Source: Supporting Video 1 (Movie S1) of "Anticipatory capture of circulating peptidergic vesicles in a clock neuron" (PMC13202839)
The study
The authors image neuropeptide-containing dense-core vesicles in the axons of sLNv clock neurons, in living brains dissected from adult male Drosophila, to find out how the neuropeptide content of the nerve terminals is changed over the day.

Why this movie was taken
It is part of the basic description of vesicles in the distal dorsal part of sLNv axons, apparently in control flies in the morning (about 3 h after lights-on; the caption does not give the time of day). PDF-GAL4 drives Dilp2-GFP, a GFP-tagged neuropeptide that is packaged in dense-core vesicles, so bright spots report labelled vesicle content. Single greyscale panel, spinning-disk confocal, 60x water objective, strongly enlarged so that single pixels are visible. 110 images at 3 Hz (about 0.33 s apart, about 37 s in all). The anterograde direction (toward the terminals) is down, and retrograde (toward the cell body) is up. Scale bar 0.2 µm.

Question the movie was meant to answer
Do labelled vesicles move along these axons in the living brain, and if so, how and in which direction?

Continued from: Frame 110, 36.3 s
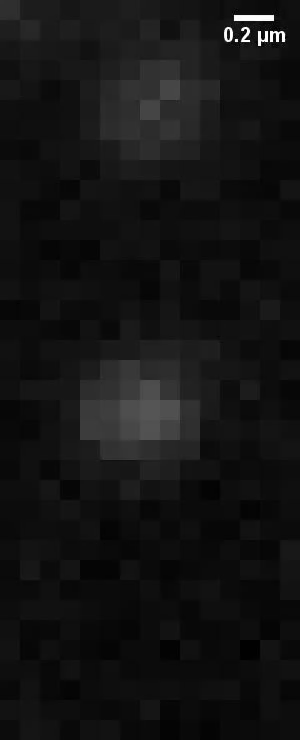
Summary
Clock neurons make neuropeptide in the cell body and ship it in dense-core vesicles, so terminal stores depend on transport, capture, return and release. In this view, Dilp2-GFP stayed in discrete vesicles or clusters that ran, paused and reversed independently. From 0 to 2 s, a strong and a weak signal moved toward the cell body, then the trailing one stalled while others passed it in both directions. From 6.0 to 8.3 s, a bright signal ran toward the terminals at up to about 1.8 µm/s and resolved into two vesicles at 7.3 s. Fainter vesicles followed the same way at 10–12 s and 13.3–14.0 s. Another stopped in mid-axon at 16.0 s and resumed after about 7 s. From 25.3 s a strongly loaded cargo ran retrogradely, turned back at 28.0–28.6 s, turned again by 29.0 s, paused near a stalled vesicle at 30.3–33 s, and left by 35 s. A further retrograde runner remained in view at 36.3 s. Kinesin and dynein are the likely motors, but they were not observed. Brightness fluctuated without evidence of release or fusion.

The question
The movie answers clearly that labelled vesicles move along sLNv axons in the living brain, in both directions and with pauses. Retrograde movement is clearest at 29.0–30.0 s and 35.3–36.0 s (about 1.0–1.6 µm/s), and anterograde movement at 6.0–8.3 s, 10.7–11.7 s and 14.3–16.0 s (about 0.7 to 1.8 µm/s, perhaps 2–2.5 µm/s for a faint vesicle at 13.3–14.0 s). The reversals at 28.0–29.0 s show one cargo, or cluster, moving both ways. Neighbours stayed still during several runs, so tissue drift cannot explain them. The answer is partial for typical behaviour: one short stretch cannot give the population's directional balance, net delivery to terminals or change over the day. Vesicles lose their identity outside the view, and some ran offset sideways, possibly in a neighbouring axon.

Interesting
1. A cargo reversed within about one frame (28.0–29.0 s), probably because opposing motors stay on the same vesicle. Purified kinesin-3 and dynein on one vesicle suffice for such reversals in vitro (PMC10662051), whereas earlier work found that dense-core vesicles reverse only at the distal and proximal ends of axons (cited in PMC12772503). The reversal here is clear, the mechanism a guess. Faster imaging with acute inhibition or knockdown of kinesin-3 (Unc-104) or dynein could test it.

2. Vesicles paused for seconds and then left: about 7 s in mid-axon, and probably about 20 s at the first stalled site. Such reversible holds could let an axon store peptide en passant. I am confident of the 7 s pause, less so of the longer one's identity. Photoactivating single vesicles while marking microtubules and release sites would show whether pauses recur at particular places.

3. Overlapping vesicles came apart again: the signal at 7.3 s split into two whose brightness summed to the original, and a vesicle of nearly the earlier brightness stayed behind at 34–35 s. The strongly loaded cargo slowed or hesitated near other vesicles (26.3–26.6 and 30.3 s), while other vesicles passed stalled ones freely. Crowding or shared tracks could be responsible, but two encounters are weak evidence. Two-colour vesicle labelling, super-resolution imaging and comparison with chance pauses away from neighbours would test this.

